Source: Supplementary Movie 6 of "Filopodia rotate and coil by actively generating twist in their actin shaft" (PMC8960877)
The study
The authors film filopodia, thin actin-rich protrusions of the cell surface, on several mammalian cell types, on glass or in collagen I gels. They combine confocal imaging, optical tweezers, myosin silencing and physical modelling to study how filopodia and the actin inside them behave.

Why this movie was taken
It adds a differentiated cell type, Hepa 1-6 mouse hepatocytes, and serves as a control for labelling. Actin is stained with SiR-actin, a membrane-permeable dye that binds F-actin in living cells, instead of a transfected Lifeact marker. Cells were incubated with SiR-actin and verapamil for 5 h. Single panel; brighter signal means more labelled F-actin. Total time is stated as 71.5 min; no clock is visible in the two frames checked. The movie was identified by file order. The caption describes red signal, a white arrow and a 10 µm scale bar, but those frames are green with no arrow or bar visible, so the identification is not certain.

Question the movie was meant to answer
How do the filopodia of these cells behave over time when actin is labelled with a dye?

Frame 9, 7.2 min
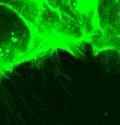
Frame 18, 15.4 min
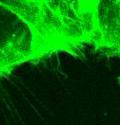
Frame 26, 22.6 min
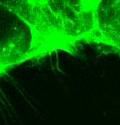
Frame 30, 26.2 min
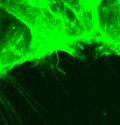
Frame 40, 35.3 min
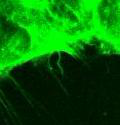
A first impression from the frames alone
An F-actin-rimmed, dark opening at the cell-cell contact shrinks and closes over about 20 min. Seen: from about 6-7 min an arch of F-actin below the foot of the contact outlines a rounded, darker area. It gets smaller by 13-18 min, is a compact dark spot enclosed by bright signal at 22-26 min, and is lost by about 30 min. Over the same period the contact band and the two rims join into one broad Y. The notes do not describe this structure. Established: hepatocytes form F-actin-lined bile canaliculi between cells, and epithelia can close gaps with actin rings. Inference: this could be a closing intercellular gap, a canaliculus-like lumen that contracts or moves out of plane, or a patch of one cell overlapped by its neighbour. Gradual shrinkage at a fixed junction favours closure over a single focus jump. Neither the membrane nor a lumen is visible.

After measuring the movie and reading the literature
An actin band squeezes a patch of cytoplasm
In one place in one movie, a dark spot that seems to close between two liver cells turns out to be as bright as ordinary cell interior, so it is most likely a patch of cytoplasm narrowed by a bright actin band that moves in from the cell's free edge.

Untested first: this movie has no membrane, lumen or myosin label and one plane, so cause and ownership of the patch stay open. Everything below concerns one event at one contact.

At the foot of the contact between the central and right-hand Hepa 1-6 cells, a dim rounded area bordered by F-actin shrinks and disappears. It is about 20 px high at 5.4 min, 9 px at 16-18 min, 5 px at 24-25 min, and last clear at 27 min. Drift is about 1 px or less, without a focus jump. That part of the first reading holds.

It is not an opening. With medium at 0 and cytoplasm at 1, the inside is 0.91-1.13 in 31 of 31 frames. The medium-filled notch nearby reads -0.03 to 0.14 in 7 of 7. In Movie 7, same cells and dye, a real gap reads -0.12 to 0.27 while it closes, and a ringed cytoplasmic patch beside it reads above 1. A medium-dark hole of the measured size, blurred as much as the filopodia, would be darker than the spot in 10 of 10 modelled frames (18-90 against 145-190). With pessimistic blur the margin falls to 17 levels at frame 27, so the late, small spot is weak evidence; the early, large area decides.

It does not close as a ring. The upper border stays at y 28-32 while the lower moves from 48 to 36. The left side moves in by some pixels too. The lower border is the bright band of the right-hand cell's free edge. It moves inward at 7 of 9 columns, including beside the spot, and not at the two rightmost. The cell's outer edge stays in place and a dimmer lamella appears in front. Early on, the area is open to the rest of the cytoplasm. The simplest account is that an actin band moves in, narrows a patch of cytoplasm against the contact and merges into the broad Y. Brightening and saturation help erase the last contrast.

Inferred only: the band is an arc or marginal bundle in centripetal flow, about 0.19 um/min if Movie 7's scale applies. The nearest paper opened shows arcs flowing inward and fusing in U2OS cells; liver epithelial cells have marginal and contact bundles. Real canaliculi pulse every 20-30 min; a lumen thinner than the section is not excluded.

The source uses the movie for filopodial rotation. Figures 1, 3, 5, 7 and the supplementary text do not show this experiment. What is left as new is one instance at a cell contact. A membrane-dye z-stack would settle it.

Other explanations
1. Closing intercellular gap, about 3%. For: rounded, bordered, shrinking. Against: a medium-dark hole of the measured size, blurred by the median filopodium width (sigma about 1.2 px) would read 18-90 grey levels in 10 of 10 modelled frames; measured 145-190. Even at sigma 2.5 px, more than the 75th percentile (1.6 px), it stays below the measured floor in 10 of 10, though by only 17 levels at frame 27 (150 against 167), so the late spot is weak evidence and the early large area is the strong evidence. A real gap in Movie 7 reads -0.12 to 0.27 in frames 3-31 (15 samples; 0.40 at frame 1).
2. Canaliculus-like lumen, about 5%. For: hepatocyte-derived cells, actin border, time scale. Against: not dark, open to cytoplasm at first, one main moving border. A lumen thinner than the optical section is not excluded.
3. Overlap by the neighbour, about 10%. For: could give a bright margin; left border also moves. Against: band continues beyond the contact with a lamella in front. Needs a membrane dye.
4. Focus or display change alone, about 5%. For: brightening, saturation, slightly falling sharpness. Against: no jump, drift about 1 px, one border moves while another stays.
Remaining probability: mixtures, or cytoplasm narrowed by some other actin assembly.

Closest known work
Nearest: PMC4714978 (opened at passages): in U2OS cells transverse arcs form at the lamellipodium-lamella interface, flow centripetally and fuse into thicker bundles; related fibre elongation about 0.25 um/min. Same: a band moving inward and merging with another. Differs: single cells, no contact, resolved arcs.
PMC7140442 (opened at passages): rat liver IAR-20 cells have marginal bundles at free edges and circumferential bundles at contacts; retrograde flow after EGF. Differs: EGF; no pinched cytoplasmic patch in the passages read.
PMC4867683 (opened at passages): hepatocyte canaliculi open and close every 20-30 min. Same: time scale, F-actin border. Differs: real lumen, rhythmic.
PMC4309897 (opened at passages): actin-cable closure of cell-free gaps. Differs: real, much larger hole.
PMC8960877 (source, opened): not discussed.
Left as new: only the place, a band meeting a cell contact in Hepa 1-6 cells, seen once.

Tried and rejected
Flood-fill area was unstable in single frames and drifted to the advancing notch after frame 30; replaced by radial half-heights and profiles. The radial measure also leaves the spot by about frame 37, and no area after frame 31 is used. A first Movie 7 gap area leaked into the medium; fixed boxes work only to frame 31 because the structure then shifts. Earlier simulated discs used guessed blur; replaced by blur measured on 51 filopodium profiles, which include the filopodium's own width and so are an upper bound. First script failed on a missing module.

